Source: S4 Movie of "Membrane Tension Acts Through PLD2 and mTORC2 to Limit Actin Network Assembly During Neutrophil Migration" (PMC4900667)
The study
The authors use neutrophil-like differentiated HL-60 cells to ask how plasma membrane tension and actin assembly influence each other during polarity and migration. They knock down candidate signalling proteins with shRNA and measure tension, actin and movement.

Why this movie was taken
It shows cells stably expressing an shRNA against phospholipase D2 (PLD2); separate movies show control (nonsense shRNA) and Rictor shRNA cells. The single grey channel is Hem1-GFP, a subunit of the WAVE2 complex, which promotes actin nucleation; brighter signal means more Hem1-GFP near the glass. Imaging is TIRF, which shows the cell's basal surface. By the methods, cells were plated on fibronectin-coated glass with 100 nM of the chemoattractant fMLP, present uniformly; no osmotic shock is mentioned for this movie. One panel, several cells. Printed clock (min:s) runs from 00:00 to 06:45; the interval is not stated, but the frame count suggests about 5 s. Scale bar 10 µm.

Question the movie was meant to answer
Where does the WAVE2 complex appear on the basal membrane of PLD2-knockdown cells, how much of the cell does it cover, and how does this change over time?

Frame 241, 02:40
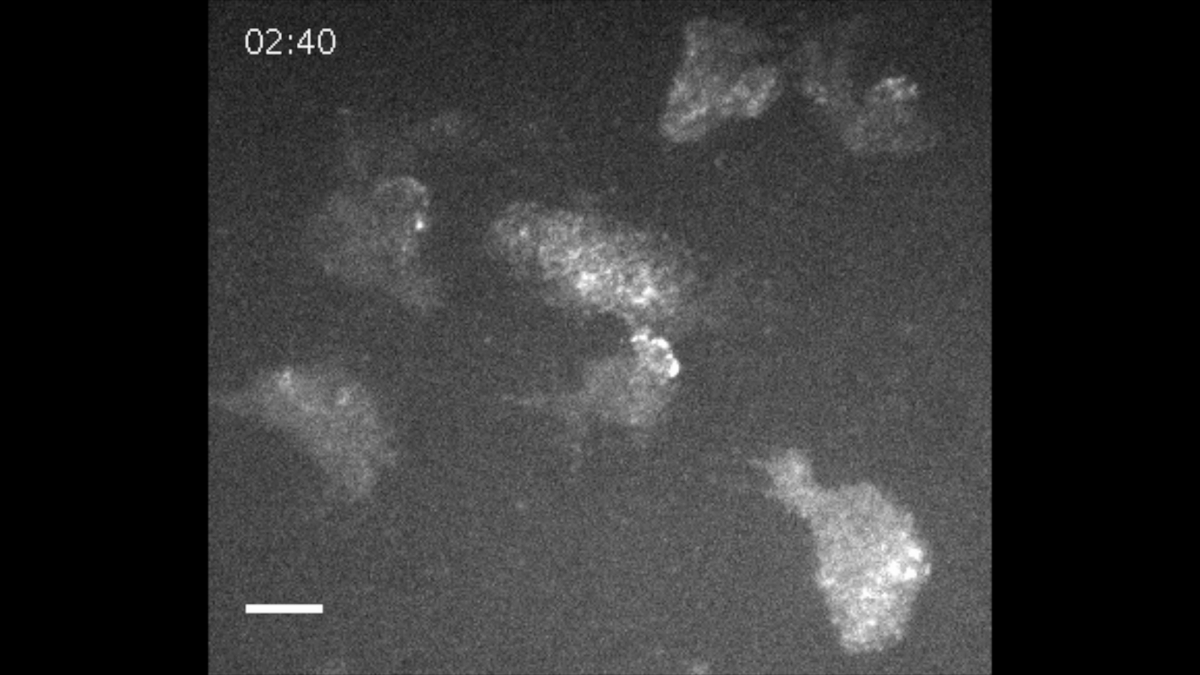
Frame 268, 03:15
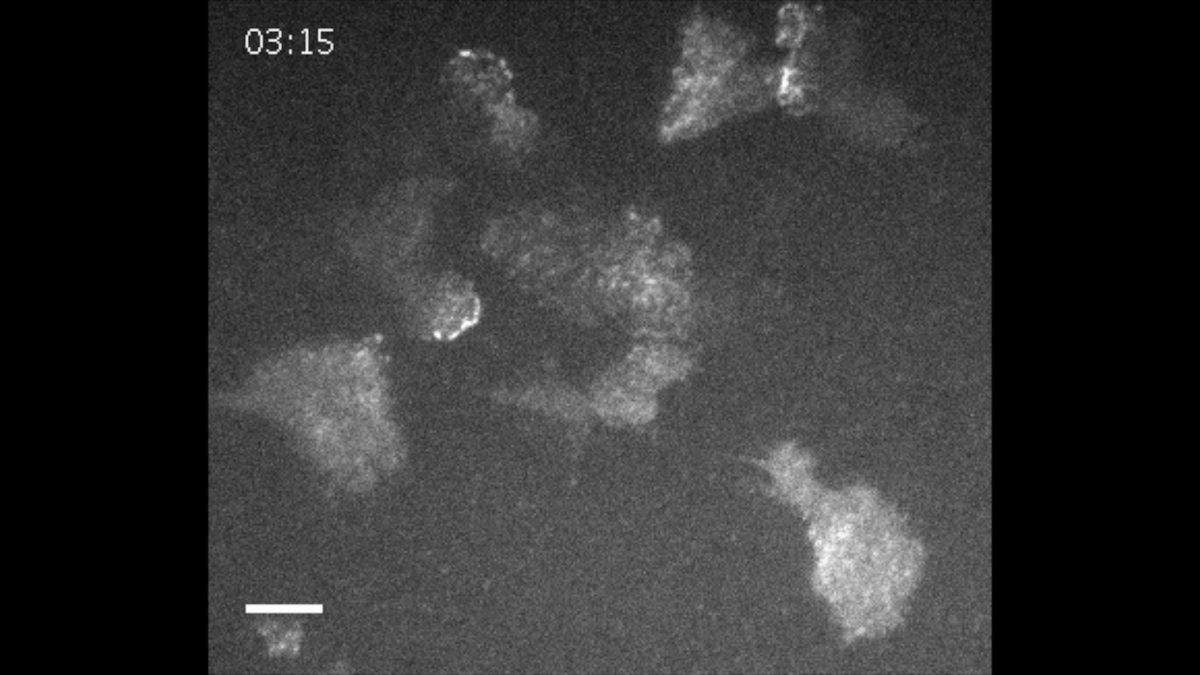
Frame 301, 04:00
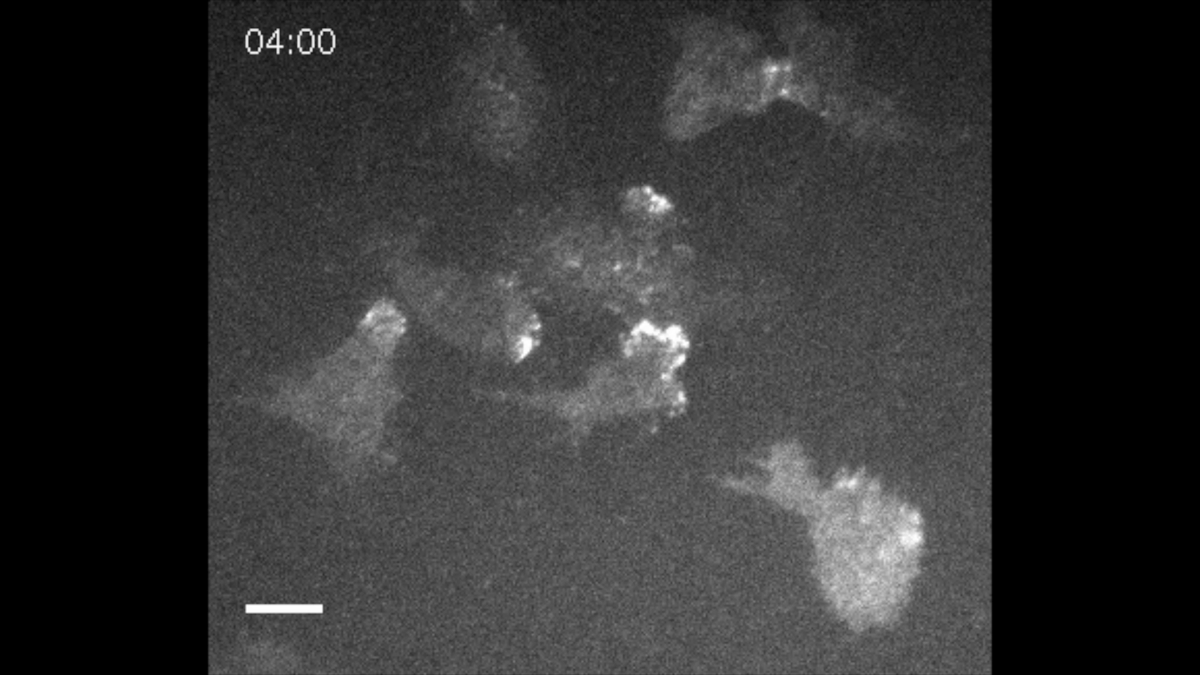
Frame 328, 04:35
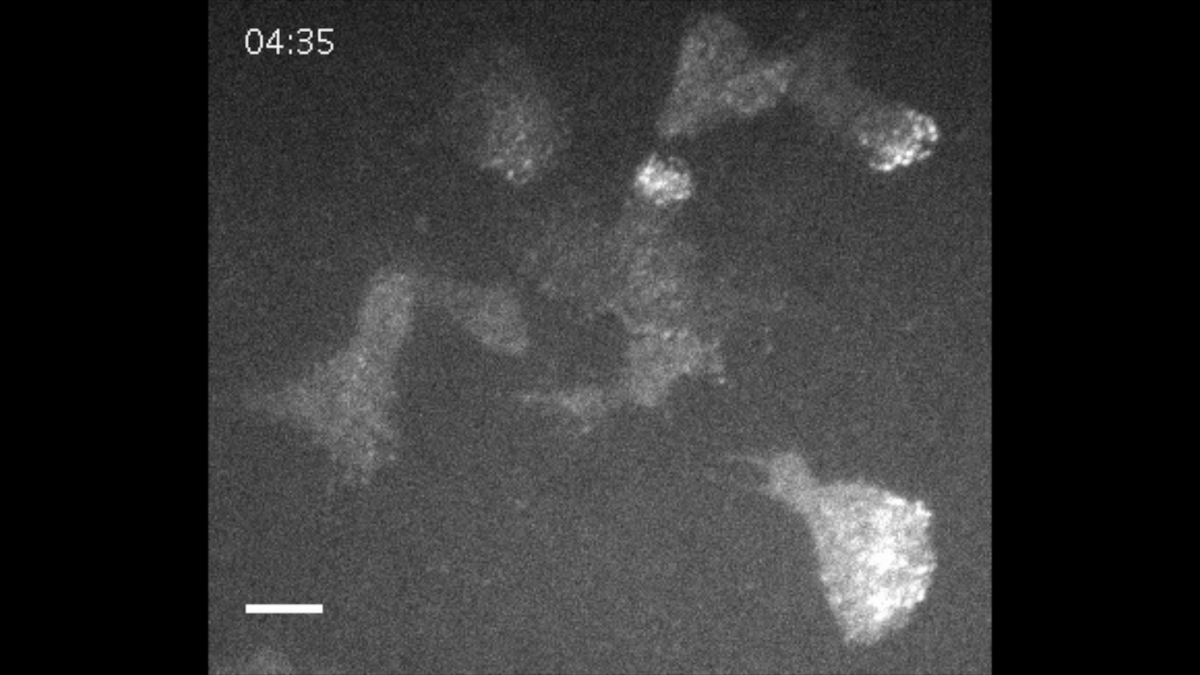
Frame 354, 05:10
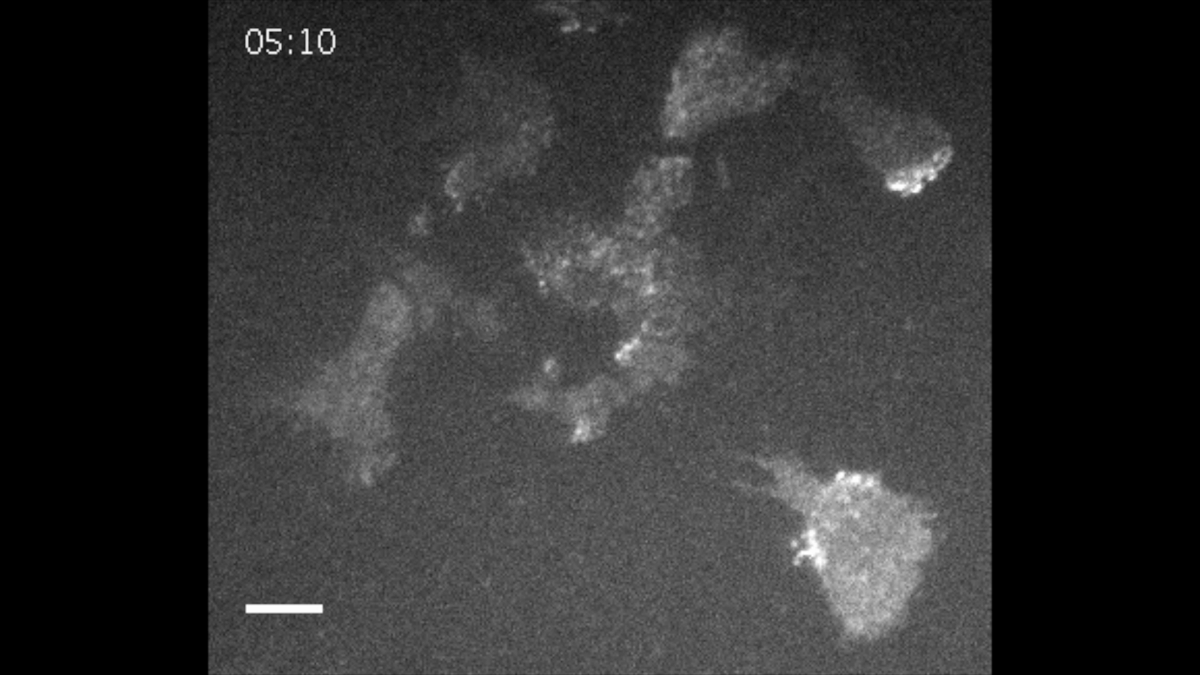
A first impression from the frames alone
Basal waves weaken while the cap is strong and return when it fades. The base fills strongly at 02:40, 03:05 and 03:30, before or just as the cap forms. It flashes weakly at 03:55 and is silent around 04:10-04:45 while the cap is compact and bright. It reignites at 04:55 as the cap breaks up, and at 05:10 the base is active with the cap dim. The notes record both histories but not this seesaw. It could mean that a marginal front and a basal wave compete for one limited pool of WAVE2 or active Rac, or that a protruding front inhibits the base through tension, even with PLD2 reduced (inference). It is one cell and one cycle, and ownership of the cap is probable rather than proven.

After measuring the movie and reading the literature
Cell's underside stops pulsing during one strong protrusion
In one PLD2-knockdown neutrophil-like cell, flashes of the actin-promoting WAVE2 complex on the underside, about 25 s apart, faded and stopped for about a minute while one protrusion was at its strongest and returned within 10-15 s of its collapse, but only one of the four protrusion episodes in this cell shows this cleanly.

The first reader saw, in one PLD2-knockdown cell, WAVE2 flashes on the underside fade as a protruding cap strengthened and return when it collapsed. In that window the pixels agree. The cap grows from the cell's own upper edge and stays joined by a stalk. The base flashes at 02:15, 02:40, 03:05, 03:30 and, at half height, 03:55. The next two beats are missing while the cap climbs to its maximum at 04:40. The cap loses most of its signal by 04:50, and the base flashes at 04:55-05:00. The upper-middle cell keeps its own 20 s rhythm throughout, so lamp and focus are not the cause.

As a rule for this cell the seesaw is weak. Of four front episodes, only the cap shows clean silence. Two left-tip episodes go with a weak base, but one contains a small flash at 01:20 and the other begins after the base is already weak. In the opening episode, front and base are both very bright. The base had halved at 03:55 with no stronger cap, and made no flash at 05:10-05:25 with no front. Base against cap gives rho -0.44, p = 0.11 over the chosen window and -0.12, p = 0.38 over the longer one; flash amplitude against cap has the opposite sign (+0.29, p = 0.67). Only base against all fronts passes, and it leaves out the opposed opening.

Cause is untested. Exhaustion of WAVE2 is unlikely: flashes carried total membrane signal to 840-948 thousand units, against about 550 at peak cap. The cell drew in its left edge by roughly 5 µm, so contact may contribute, yet the 05:00 flash occurred with the edge still drawn in. I put long-range suppression by the cap at about 40%, and coincidence with an intermittent oscillator at 35%.

Figure 3D, which shows this experiment, reports only wave-front area. The paper simulates competition through tension; WAVE2 inhibition there needs the PLD2-mTORC2 link. A pause in a knockdown cell is mildly unexpected, but residual PLD2 would suffice. The nearest opened result is mutually exclusive Rac responses at two optogenetic spots in HL-60 cells (PMC10553818); basal waves stopped by tension changes are also published (PMC5762918). What remains new is the timing in one cell. Control and Rictor movies held no comparable cell. The deciding test is local optogenetic Rac or PI3K at the edge of oscillating cells, with and without PLD2.

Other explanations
1. Intermittent oscillator that paused by coincidence, about 35%. For: amplitude waxes and wanes, falls at 03:55 before the cap peaks, beat fails again at 05:25; n = 1 cycle. Against: four steady 25 s intervals before, prompt return after collapse.
2. Shape or contact change as the cell extends, about 15%. For: edge retreats about 40 px; steady core falls from 17-20 to 10-13, right base from about 40 to 25-30. Against: at the 05:00 flash the edge was still retracted (306 px, against about 281 earlier) and the footprint still small, so retraction alone does not prevent flashing.
3. Limited WAVE2 pool, under 10%. For: from 04:00 to 04:40 body falls 372 to 241 and cap rises 131 to 310 thousand units. Against: total reached 840-948 in base flashes, against about 550 at peak cap; base and front were both bright at 00:00-00:20. Dorsal and cytosolic WAVE2 unseen. Limited active Rac: untested.
4. Lamp, focus or bleaching: rejected by the neighbour's pulses and stable non-flash total.
5. Cap belongs to another cell: under 5%.

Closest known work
Nearest opened: PMC10553818 (passages). In HL-60 cells two optogenetic PI3K spots give mutually exclusive Rac responses, lost with latrunculin. Same: winner-take-all between sites in one cell. Differs: imposed edge sites, not a spontaneous front and a base rhythm.
PMC5762918 (passages): rhythmic FBP17/actin waves on the underside of immune cells stop reversibly when tension is raised or lowered. Same: tension-sensitive basal rhythm. Differs: stopped by osmotic shock or detergent, not by the cell's own front.
PMC4900667 (source): same cells and probe; competition through tension is simulated.
PMC13279283 (abstract; passages): Rac protrusions raise tension and act through mTORC2 on distant Rho.
PMC4758609 (passages): synchronised actin oscillations in Dictyostelium after Gβ loss. PMC10332813 (passages): review, includes neutrophil Hem-1 waves. PMC6413885 (one passage): waves and protrusions. No seesaw in what was read.
PMC3308728 (Houk 2012): not openable; probably an important antecedent.
Left as new: only the timing in one cell, a spontaneous base rhythm pausing while its own front peaks.

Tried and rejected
Repeated frames and title card removed. Lamp or focus change and bleaching: rejected. Conserved sum of base and cap: rejected, since flashes nearly double the total. Dose relation of base to cap: not seen. Flash amplitude against cap over the movie: wrong sign (+0.29, p 0.67). Upper-middle cell as a second case: its pulses continue beside a bright junction spot (03:15, prominence 43 with the spot near its peak; rho -0.23 overall), but spot ownership is unresolved; if the spot is its own, this is a counterexample. Rhythm search in S2 and S3: no good oscillator; the same search finds both S4 oscillators, but brightness and motility differ, so absence is no evidence of a PLD2 effect. The left-tip mask misses the opening arc, so the all-front statistics leave out the opposed episode.

